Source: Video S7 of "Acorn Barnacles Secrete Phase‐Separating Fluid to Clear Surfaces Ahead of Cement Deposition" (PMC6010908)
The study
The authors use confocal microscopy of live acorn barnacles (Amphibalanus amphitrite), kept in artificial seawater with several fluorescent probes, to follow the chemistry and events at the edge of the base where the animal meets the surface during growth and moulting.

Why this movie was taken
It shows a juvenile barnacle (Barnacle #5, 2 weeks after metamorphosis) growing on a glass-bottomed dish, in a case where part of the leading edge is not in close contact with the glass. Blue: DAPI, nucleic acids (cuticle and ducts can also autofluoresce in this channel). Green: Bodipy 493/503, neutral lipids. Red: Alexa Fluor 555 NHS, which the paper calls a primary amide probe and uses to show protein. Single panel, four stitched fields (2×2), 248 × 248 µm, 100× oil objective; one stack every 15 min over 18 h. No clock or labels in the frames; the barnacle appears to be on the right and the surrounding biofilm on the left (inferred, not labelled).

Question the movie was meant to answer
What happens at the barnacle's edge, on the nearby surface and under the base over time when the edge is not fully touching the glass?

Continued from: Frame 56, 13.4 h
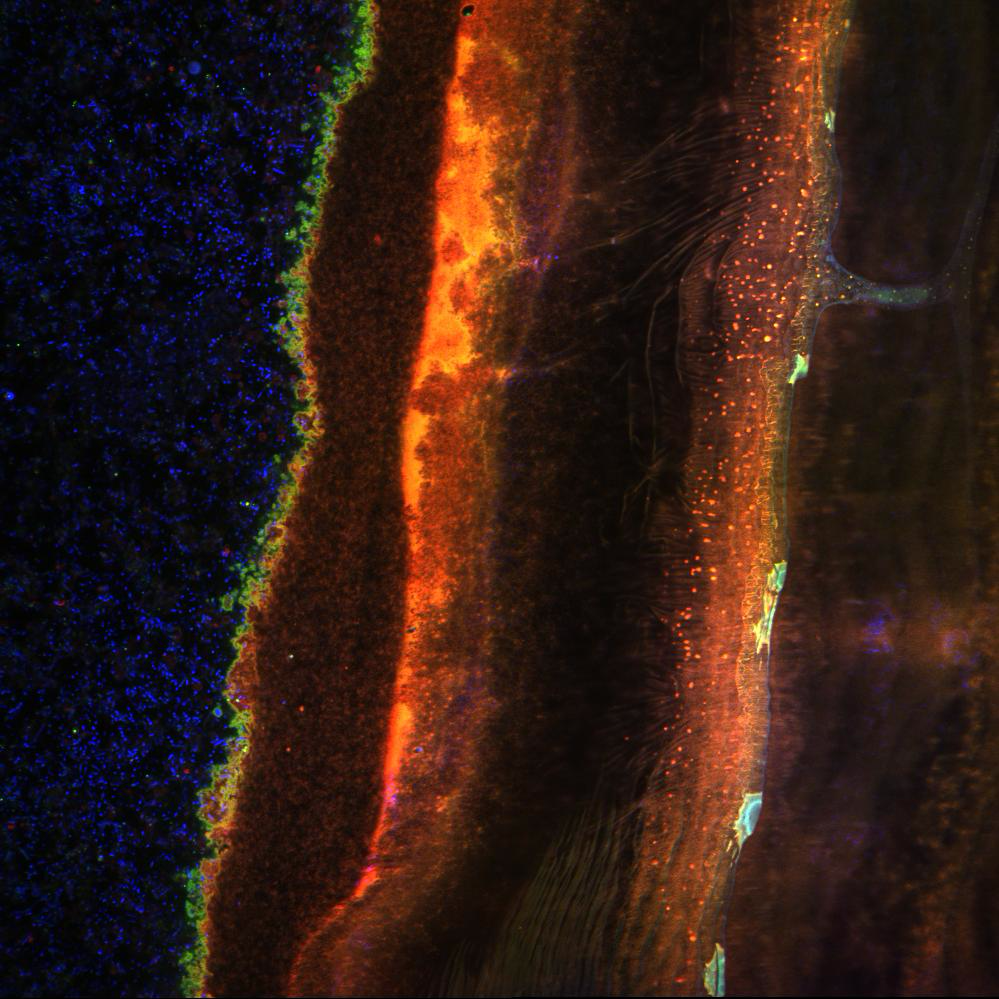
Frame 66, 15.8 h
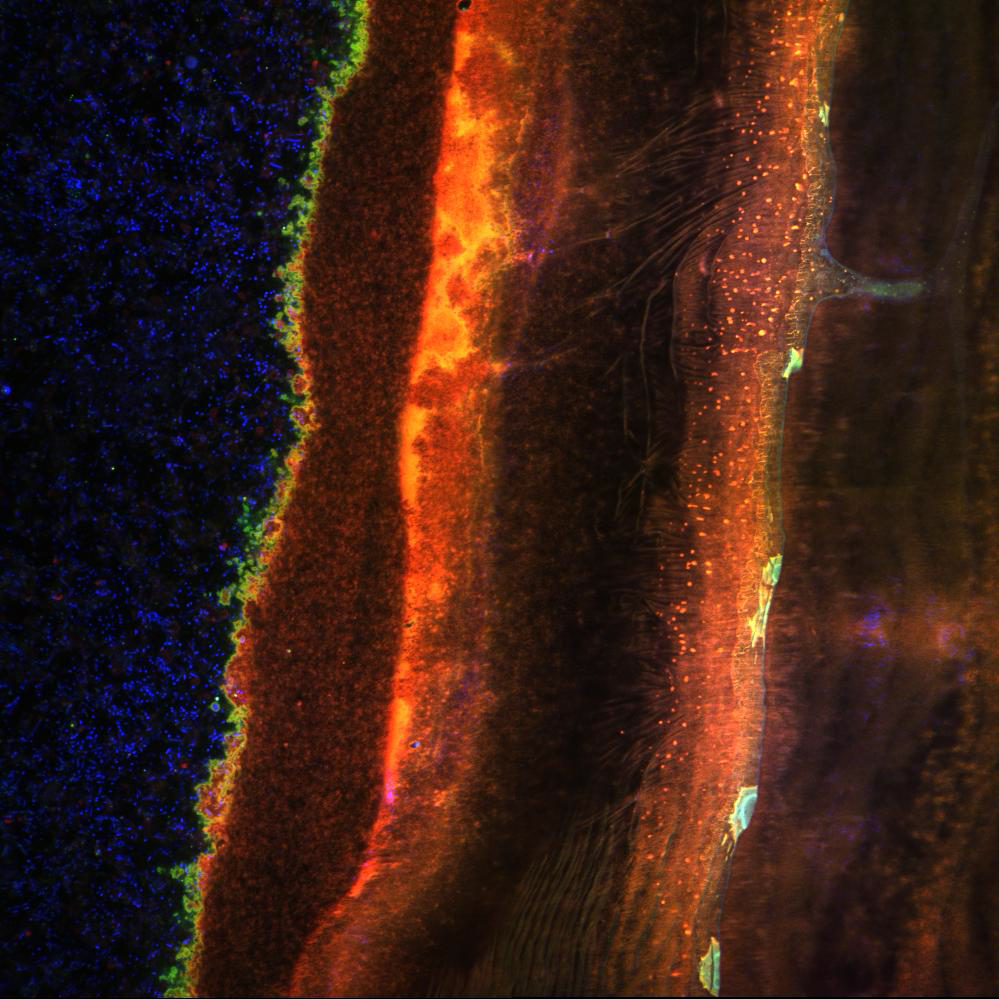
The barnacle is in a quiet phase of movement but not of chemistry: it holds the cleared glass while NHS-labelled protein keeps accumulating, without expanding. The sharp protein border, almost all of the lipid front and fixed biofilm spots keep their spacing, so the small shift they share is drift rather than growth; one short stretch of front still bulges out by about 3 µm. Bacteria have not visibly recolonised the strip, and those just outside the front remain DAPI-positive, again suggesting that clearing depends on contact with the secretion.

Across the cleared strip the granular NHS signal rises by roughly another 40%. Its grains keep their places on the glass and it forms a broad plateau instead of fading away from the rim, so it is material on the surface, not glare from the bright deposit. It may be adsorbed protein or residue of the secretion, though slow dye uptake could do the same. Beneath the rim the deposit also becomes brighter and more continuous.

Further in, the lipid-and-protein spots mostly keep their positions, with no visible discharge, which favours anchored structures such as gland openings or secretory stores over free droplets. Diffuse protein signal around them jumps only in the last 15 min, as the distal duct fades, which points to focus rather than secretion.

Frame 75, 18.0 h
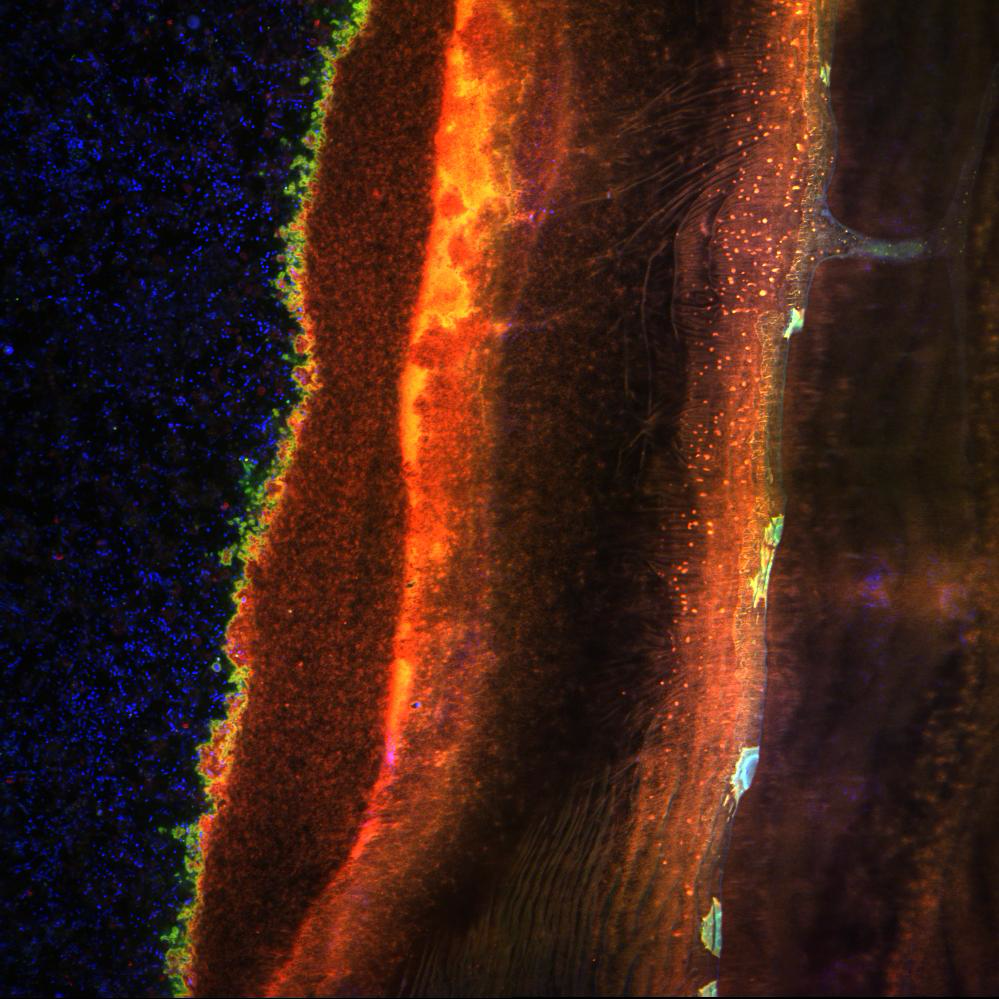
The barnacle ends the movie holding a cleared strip roughly 30–40 µm wide without expanding into it, while protein label on that strip is still rising. Fixed biofilm spots, the lipid front, the sharp protein border and the side branch all move together by about 10 µm, so this is drift rather than growth. Bacteria have not visibly recolonised the strip, while DAPI-positive puncta persist just beyond the front, so the cleared zone still matches what the secretion reached.

NHS signal across the strip gains roughly another quarter, with the same grains in the same places, so a protein-bearing film probably continues to build or take up dye. Beneath the rim, the protein layer keeps its lobed pattern. It brightens only slightly, but its brightest parts are at the display limit, so the frames cannot show whether it has set or is still accumulating. Further in, the lipid-and-protein spots and the lipid-stained patches along the inner border stay in place, with no second release.

Over 18 h, then, a poorly fitting edge was followed by a burst of lipid-rich fluid that cleared the biofilm, then by slower protein build-up both beneath the rim and on the cleared glass. The barnacle has probably prepared this glass for a later expansion, which the movie does not capture.

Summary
The barnacle's base grows at a cuticle-covered rim, where adhesion depends on clearing microbes before protein is laid down. By 1.5 h the outer cuticle band, about 15–20 µm wide, had faded along most of the rim, leaving bare glass; one piece held at one end until after lipid release began. The band probably lifted or was shed. Bodipy-stained lipid gathered beneath the edge from 1.9 h, about 25 µm inside the original rim, bulged by 3.9 h, and surged across the gap by 4.9 h. It entered the biofilm by 7.3 h, and few DAPI-positive bacteria remained behind its front. Lobes and sharp borders suggest an oily phase separating from seawater, with an unlabelled phase opening behind it. By about 9.7 h the front had detached; parts still crept outward, and by 13.4 h it had nearly stalled. NHS-labelled protein meanwhile gained on lipid beneath the edge, acquiring a sharp outer border by 10.9 h. NHS label on the cleared strip also rose about fourfold between 8.5 and 18 h. This is probably adhesive, new cuticle or a surface film building up.

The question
Where the edge fits poorly, the barnacle releases lipid-rich fluid that crosses the gap and clears bacteria (mostly 3.9–10.9 h, ending near 13 h). Protein label builds up behind it, under the rim from about 5 h and on the cleared glass from about 8.5 h. The movie shows the spread and loss of bacteria clearly. It answers the rest partly. Other work describes a hydrophobic, oxidant-rich fluid that clears microbes ahead of the base, with the edge epidermis as its likely source (PMC11293433), but this movie carries no oxidant probe. It does not show whether bacteria are lifted, engulfed or lysed, where the fluid originates, or whether the protein is cement; dye uptake, bleaching, focus and display saturation could alter the lipid-to-protein change. Growth over the cleared strip is not seen: at 18.0 h the side branch keeps its 0.0 h spacing from biofilm spots to within about 1 µm, and the protein border lies several micrometres inside the original rim.

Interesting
1. The glass exposed when the outer band faded was nearly bacteria-free before visible lipid release, yet puncta lay further inward. The band may seal glass cleared in an earlier cycle. Bare glass: fairly sure; cause: unsure. Test: follow successive moults with a cuticle stain, z-stacks and biofilm labelled beforehand.

2. The front kept advancing by several micrometres after its last lipid tether broke, as a dark phase widened both toward the biofilm and back toward the rim. Unlabelled fluid may push the lipid ahead of it, while bacteria just beyond the front keep their positions and DAPI label. Pattern: fairly sure; driver and killing mechanism: unsure, because DAPI does not report viability. Test: use phenolic and oxidant probes, live/dead probes and inert beads, imaged every few seconds.

3. The cleared strip gains granular NHS label fixed to the glass, well beyond the rim. The animal may condition the surface with protein before growing over it. Accumulating label: fairly sure; new protein rather than slow dye uptake: unsure. Test: add NHS dye only at late times, and use cement-protein antibodies on the strip.

